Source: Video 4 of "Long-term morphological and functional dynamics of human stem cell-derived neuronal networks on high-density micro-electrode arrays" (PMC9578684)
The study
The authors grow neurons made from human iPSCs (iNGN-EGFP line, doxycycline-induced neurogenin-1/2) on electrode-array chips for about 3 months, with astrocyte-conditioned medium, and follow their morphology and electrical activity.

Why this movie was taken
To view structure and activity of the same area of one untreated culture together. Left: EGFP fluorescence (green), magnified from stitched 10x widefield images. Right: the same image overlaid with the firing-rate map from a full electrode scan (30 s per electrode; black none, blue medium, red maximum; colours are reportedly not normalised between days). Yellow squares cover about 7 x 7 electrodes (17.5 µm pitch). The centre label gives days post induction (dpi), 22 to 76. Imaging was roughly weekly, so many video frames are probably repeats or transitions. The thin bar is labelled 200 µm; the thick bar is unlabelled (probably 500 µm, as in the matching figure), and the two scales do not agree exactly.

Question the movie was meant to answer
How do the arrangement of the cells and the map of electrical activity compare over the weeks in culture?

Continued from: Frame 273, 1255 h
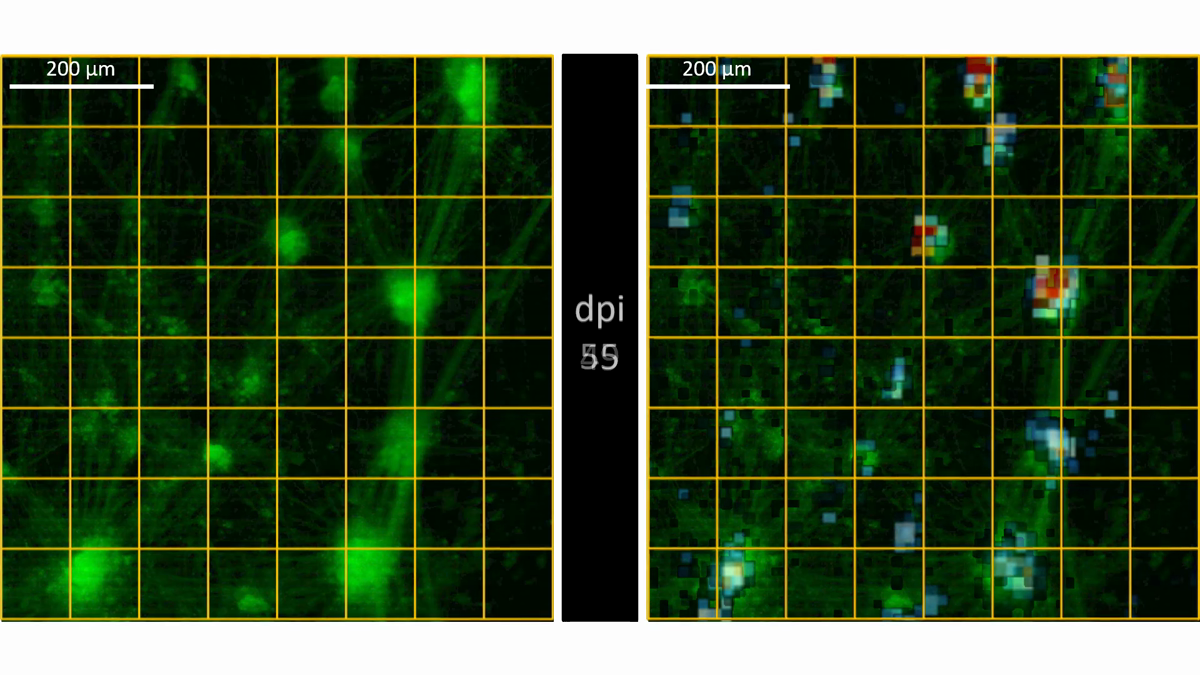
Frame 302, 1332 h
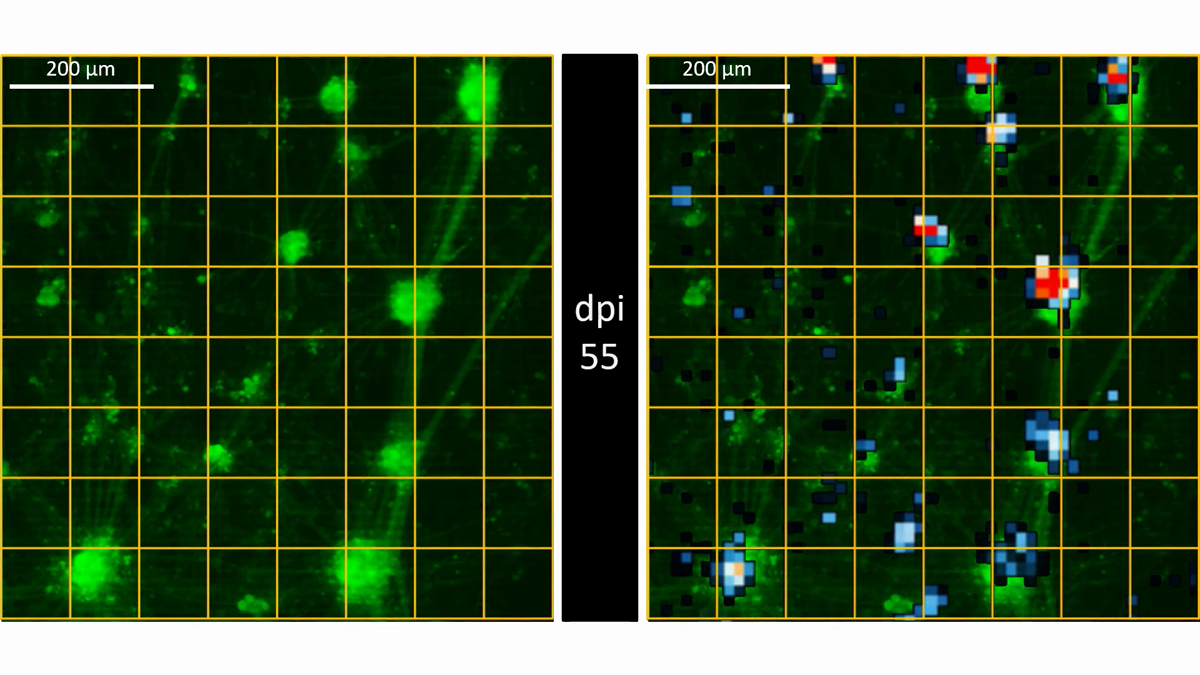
By 55 dpi the neurons have the same cluster network, now with denser clusters and leaner connections. The upper-right tract has narrowed into a cord, and many fine neurites between clusters are faint, which suggests further bundling or pruning, although a focus or exposure difference could also hide thin fibres. The tract clump is compact again and lower on its cable: its gap to the lower-right cluster has shrunk from about 235 to 210 µm since 49 dpi, and their hotspots have closed by the same amount, so the clump really is moving. Shortening of the cable between them is a likely cause. The small clump left of centre is grainy, either loosely packed somata or neurons breaking up.

Most hotspots now sit about two electrodes above their clusters, where earlier they lay below. On the full-array map of this culture these sites keep their electrodes, so the overlay moved, not the spike sources. Allowing for this shift, the left-of-centre clump does fire, and the patch between the two lower clusters remains without a bright source, so dim neurons or an axon still seem likely. The large lower-right cluster shows mostly low rates while smaller upper ones have top-rate cores, again separating firing from cluster size.

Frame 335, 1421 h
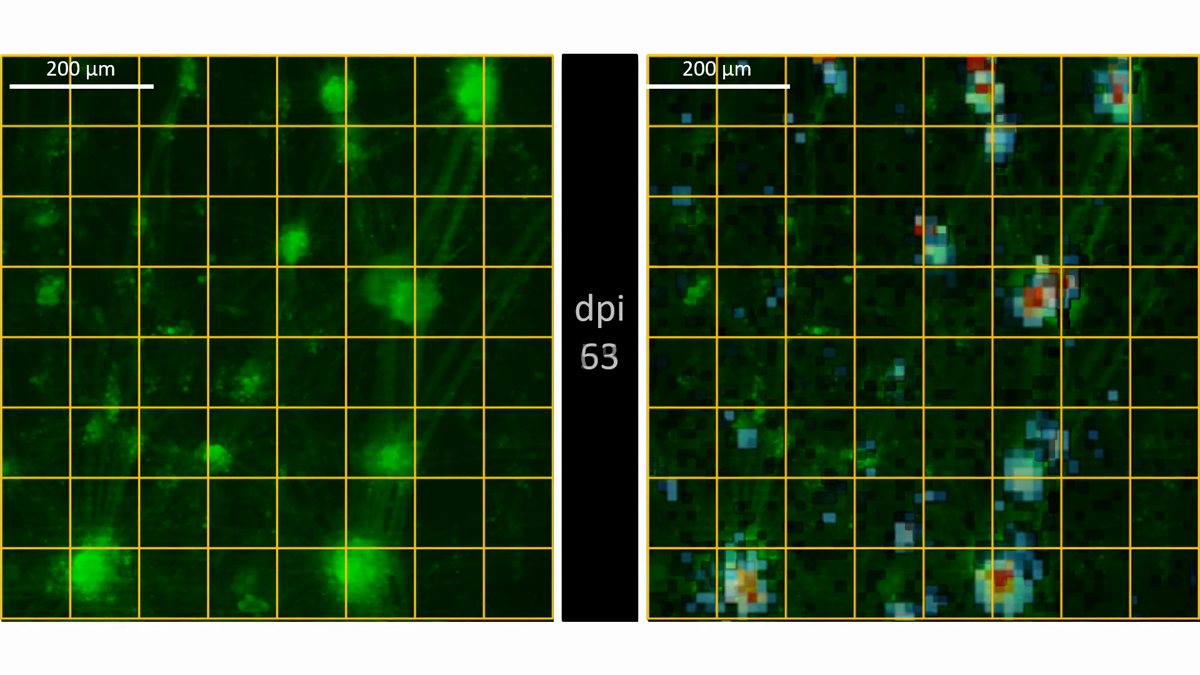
The large lower neuronal clusters are joining the strongest firing sites as the 63 dpi recording dissolves in. The lower-right cluster, mostly low-rate at 55 dpi, gains a top-rate core within a broad active patch, and the lower-left one gains a similar core. Meanwhile the modest cluster above the centre appears to fall to moderate firing. This change of rank within the map is hard to explain by unnormalised colours alone, so more neurons, stronger synaptic drive or better electrode contact probably contribute. The separation of firing from cluster size may therefore be temporary.

Most hotspots move down by about two electrodes, undoing the earlier overshoot. The cluster right of centre gains a lobe on its left, farther than most neighbours shift, and its hotspot does the same, while the cord above it appears as several strands. The double outline is probably one cluster at an old and a new position, pulled aside by unequal neurite tension. The patch between the lower clusters fades without clear replacement, whereas many near-silent sites appear across the field, perhaps sparse spikes or noise.

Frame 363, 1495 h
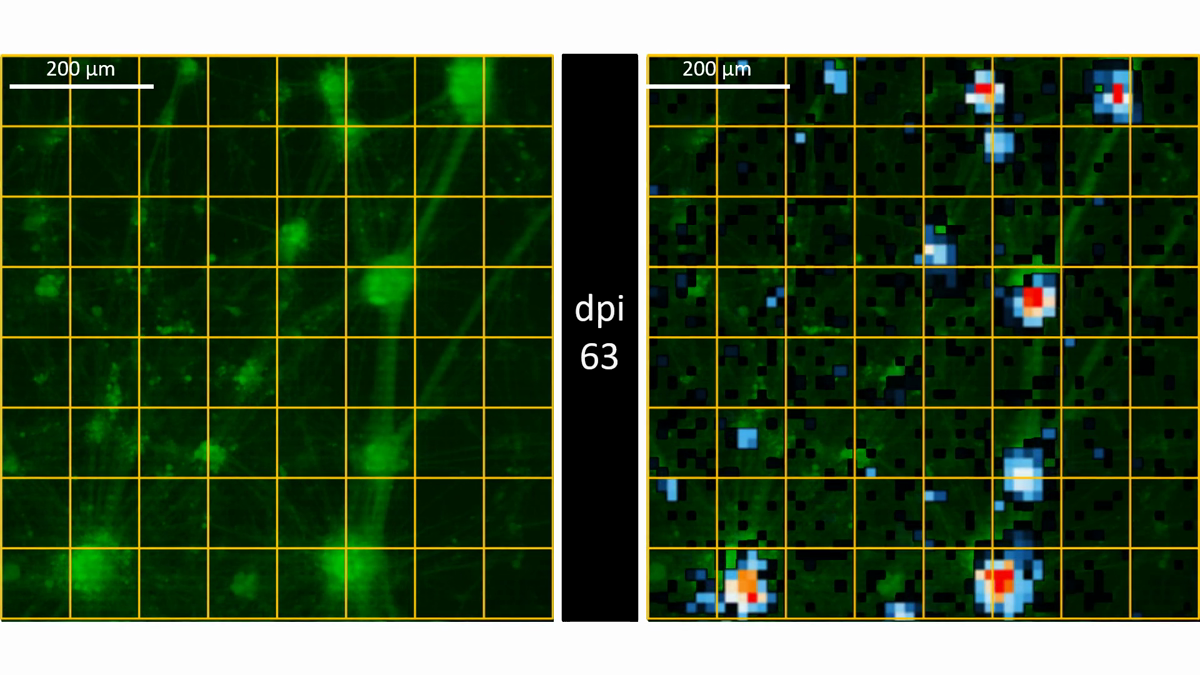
The neurons now share a more continuous cabled network at 63 dpi, with detectable firing concentrated on the clusters. A thick, straight cable connects the cluster right of centre through the tract clump to the lower-right cluster, and the long diagonal bundle joins it. Two members of this network have moved since 55 dpi while small clumps nearby stayed put. The cluster right of centre has gone about 45 µm toward the cluster above the centre, narrowing their gap from about 225 to 170 µm, and their hotspots have closed by about 40 µm. The tract clump has crept closer to the lower-right cluster, now about 190 µm away. Pulling by bundled neurites is a likely cause.

The clean map confirms high-rate cores in both lower clusters, but they share top rank with the cluster right of centre. Only moderate firing remains at the cluster above the centre. The left-of-centre clump and the patch between the two lower clusters are almost silent, whether through cell loss, weaker drive or lost contact. Hotspots lie one to two electrodes below upper clusters but two to three below lower ones, suggesting slightly mismatched image scales. The cables remain mostly quiet.

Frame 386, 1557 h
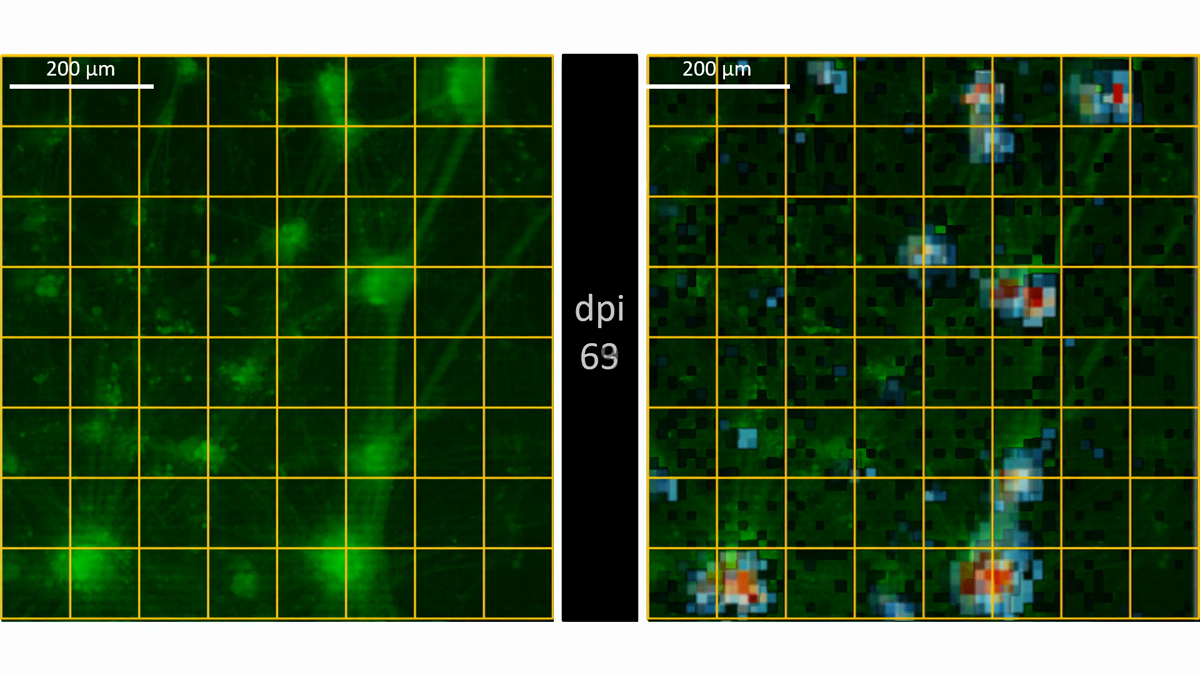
Detectable firing appears to be extending along the neurite cable between the tract clump and the lower-right neuronal cluster as the next recording, probably 69 dpi, dissolves in. Mostly weak to moderate activity fills the gap between their hotspots. A sideways shift could not close that vertical gap, and the new band follows the cable's course. Axons carrying more spikes or pressing closer to the electrodes could explain this, as could somata spread along the cable. If it persists in the clean map, it will qualify my view that the cables are quiet. The paired upper-middle clusters also become linked by activity.

Most incoming hotspots lie one to three electrodes to the left. Since distant clusters shift together, registration explains most of this, and the wider patches are partly overlap. The cluster right of centre shifts about an electrode more than the lower-left one, so its second high-rate core is likelier the same cluster still being pulled toward the cluster above the centre than a new source. The neuronal layout is therefore not fully anchored. The left-of-centre clump remains almost silent.

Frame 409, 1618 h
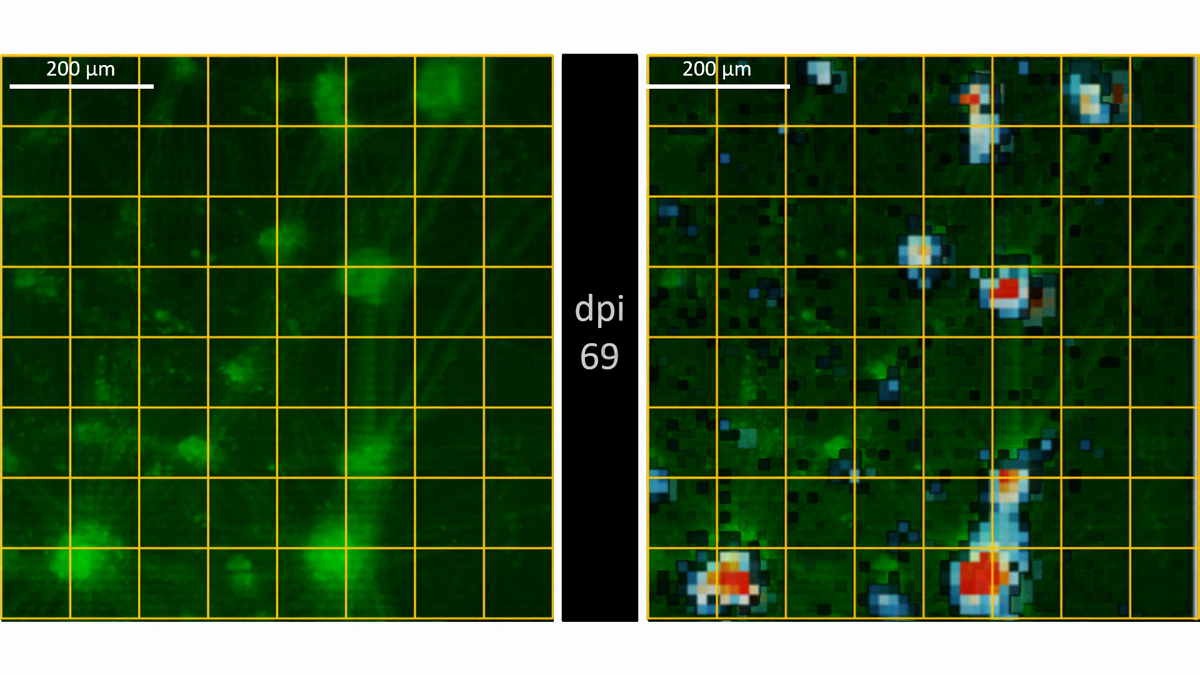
Neurons along the short cable between the tract clump and the lower-right cluster now form a continuous firing zone. The band strengthens as the 63 dpi map fades, so it belongs to 69 dpi and qualifies my view that the cables are quiet. The tract clump gains a high-rate core, and a few weak sites trail upward along the start of the diagonal bundle. The upper cable, toward the cluster right of centre, remains nearly silent. Conduction alone would not readily explain this contrast; the active segment probably contains somata or lies closer to the electrodes, consistent with its broader EGFP signal.

The cluster right of centre keeps one core while its right-hand partner fades, so the two cores marked one cluster before and after it moved; it has come some 20–30 µm closer to the cluster above the centre. The two upper-middle clusters run together into one elongated body with one active patch. The upper-right cluster draws 25–50 µm nearer the cluster right of centre and appears reduced to moderate firing, although the colours are unnormalised. The network is thus still contracting, while the small clumps left of centre stay put. The lower clusters retain top-rate cores, and the left-of-centre clump regains only weak activity. The long bundles look fainter and split into strands, through loosening or a focus change.

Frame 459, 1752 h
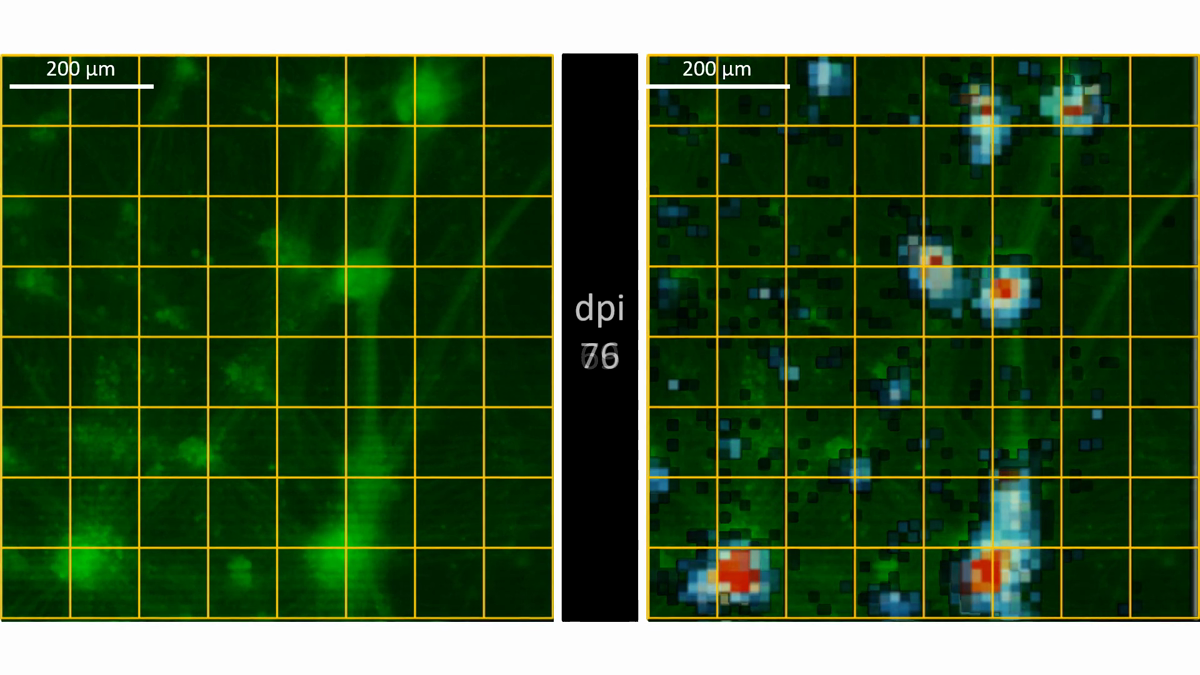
The neurons appear to be pulling neighbouring clusters together between 69 and 76 dpi. Set against the small rightward shift shared by most of the field, the upper-right cluster moves about three electrodes (some 55 µm) toward the upper-middle cluster, which itself stays put, and its hotspot makes the same move. The cluster above the centre fades at its old place and comes up nearer the cluster right of centre; their gap closes from about 150 to 100 µm, and their hotspots close by as much. Registration error cannot make cells and spikes converge together, and tension along connecting neurites is a likely cause, though the dissolve still adds some overlap.

The clean 69 dpi map confirmed the active cable segment. At 76 dpi it is broader and more even, while the tract clump's high-rate core is disappearing and its EGFP forms an elongated mass continuous with the lower-right cluster. Somata spreading or merging along this segment now seem likelier than axonal conduction alone. The cables above it condense into clearer cords yet stay nearly silent. Both lower clusters keep top-rate cores, so activity still broadly tracks the larger gatherings of somata.

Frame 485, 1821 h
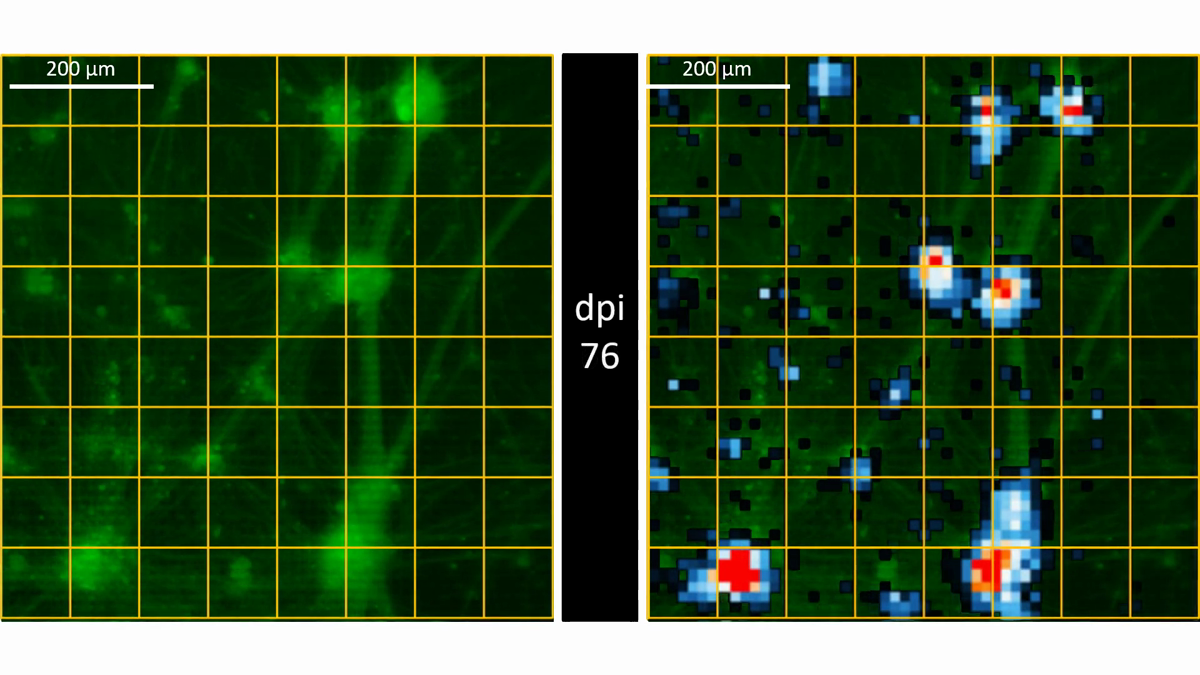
By 76 dpi the neurons are drawn into a few gatherings of somata joined by cables, and nearly all strong firing comes from those gatherings: allowing for the small shared offset, about 98% of strongly firing electrodes fall on the brightest tenth of the EGFP area. The clean map shows the tract clump merged with the lower-right cluster, their centres now only about 100 µm apart against 165 µm at 69 dpi, with intermediate firing along the joined mass and a top-rate core only at its base. The cables above stay almost silent.

The cluster above the centre now lies as a compact clump against the cluster right of centre, and its firing forms a separate hotspot with its own small top-rate core. So the two clusters have met without their activity merging into one site. The upper-right cluster likewise sits closer to the upper-middle one.

Small clumps left of centre fire weakly, while the grainy EGFP above the lower-left cluster is mostly quiet, perhaps from degenerating or poorly coupled cells. Over the weeks, activity thus came to track clustered somata, but size alone does not set rate.

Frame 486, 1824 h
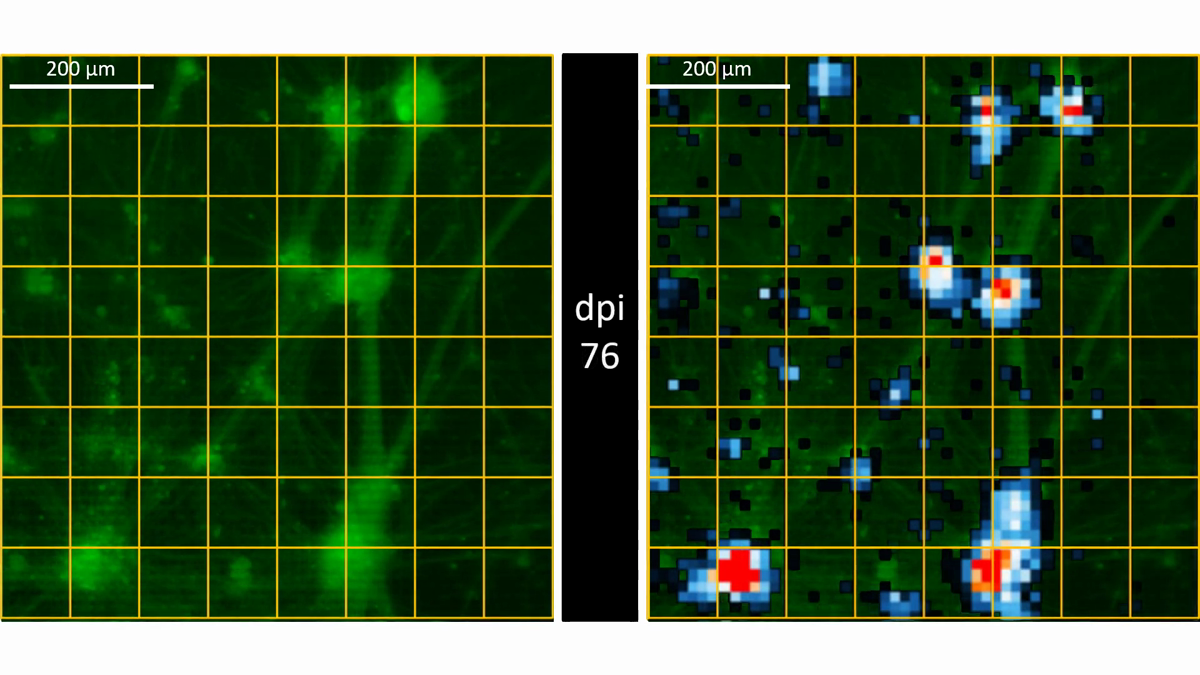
The neurons show no change here: every cluster, cable and firing site matches the previous frame, and the label still reads 76 dpi. This is the same recording held on screen, so it says nothing about whether the network was stable over these hours. Clusters were still shifting and merging between 69 and 76 dpi, and no later recording in this movie shows that this has stopped.

The held map does sharpen one point. The lower-left and lower-right clusters have equally large top-rate cores, about eleven electrodes each. Yet the lower-left one's EGFP is dimmer and more diffuse than that of the upper-right cluster, whose core covers only a couple of electrodes. Reporter brightness therefore still shows where neurons gather, not how strongly they fire. Local excitability, synaptic drive and contact with the electrodes probably set the difference, and these images cannot separate them.

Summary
Human iPSC-derived neurons, made postmitotic by neurogenin, rebuilt a scattered culture into clusters of somata joined by neurite cables. At 22 dpi (528 h) most neurons lay singly or in small clumps, and only a few small sites fired strongly. By 28 dpi (664 h) they had gathered into spaced clusters, whose spacing held to 36 dpi. Between 36 and 42 dpi (1009 h) clumps along the right edge moved about 120 µm inward; they joined existing clusters or became the tract clump, and straight bundles connected many clusters. The network then kept contracting: from 42 to 76 dpi (1821 h) the gap between the tract clump and the lower-right cluster fell from about 245 to 100 µm as they merged, and the clusters above and right of the centre closed from about 250 to 100 µm. The upper-right cluster also drew inward. Adhesion and neurite tension probably drove this. By 69 dpi (1618 h) firing extended along the short segment below the tract clump. Electrodes detect spikes best near somata and axon initial segments; in sparse rat cultures about 86% of recordings were somatic (PMC5021702). Gathered somata therefore give compact active patches, whereas most cables stayed nearly silent.

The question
The movie answers this largely in space, not in rate. Once the shared offset of one to three electrodes is allowed for, the share of strongly firing electrodes on the brightest tenth of the EGFP area rose from under a third at 22 dpi to about three-quarters at 28 dpi, two-thirds at 42 dpi, and 90% or more from 49 dpi. Scattered active sites roughly halved between 36 and 42 dpi. When clusters moved, their hotspots followed. But cluster size and EGFP brightness did not predict rate, and ranks changed between 55 and 63 dpi. The offsets are misregistration: at 55 dpi the overlay shifted while the sites kept their electrodes. Dissolves such as 929, 1255 and 1557 h mix two recordings. Unnormalised colours prevent comparing rates between days, and one untreated culture cannot show whether clustering causes firing.

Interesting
First, whole clusters travelled and met. Cells and spikes, recorded independently, give similar closing distances, and the authors' own cell tracks show the inward move from the edge. I am confident of the movement, less of the cause. Neurite tension is likely, as proposed for other cultures (PMC3222678). Daily imaging with fixed landmarks, laser-cutting cables or inhibiting myosin II would test it.

Second, the long cables stayed nearly silent while the short lower-right segment became active by 69 dpi, as the tract clump closed on the lower-right cluster. That segment probably contains somata. The contrast is clear; its explanation is moderately likely. Nuclear and axon-initial-segment staining, with spike-triggered averaging to reveal small axonal spikes, would separate somata from conduction or poor contact.

Third, the cluster above the centre had top-rate sites from 36 to 55 dpi, only moderate firing at 63 dpi, and a small top-rate core again at 76 dpi. Synaptic drive or electrode contact may have changed. Confidence is low, given single 30 s scans. Repeated normalised scans, impedance measurements and glutamate-receptor blockers would help.

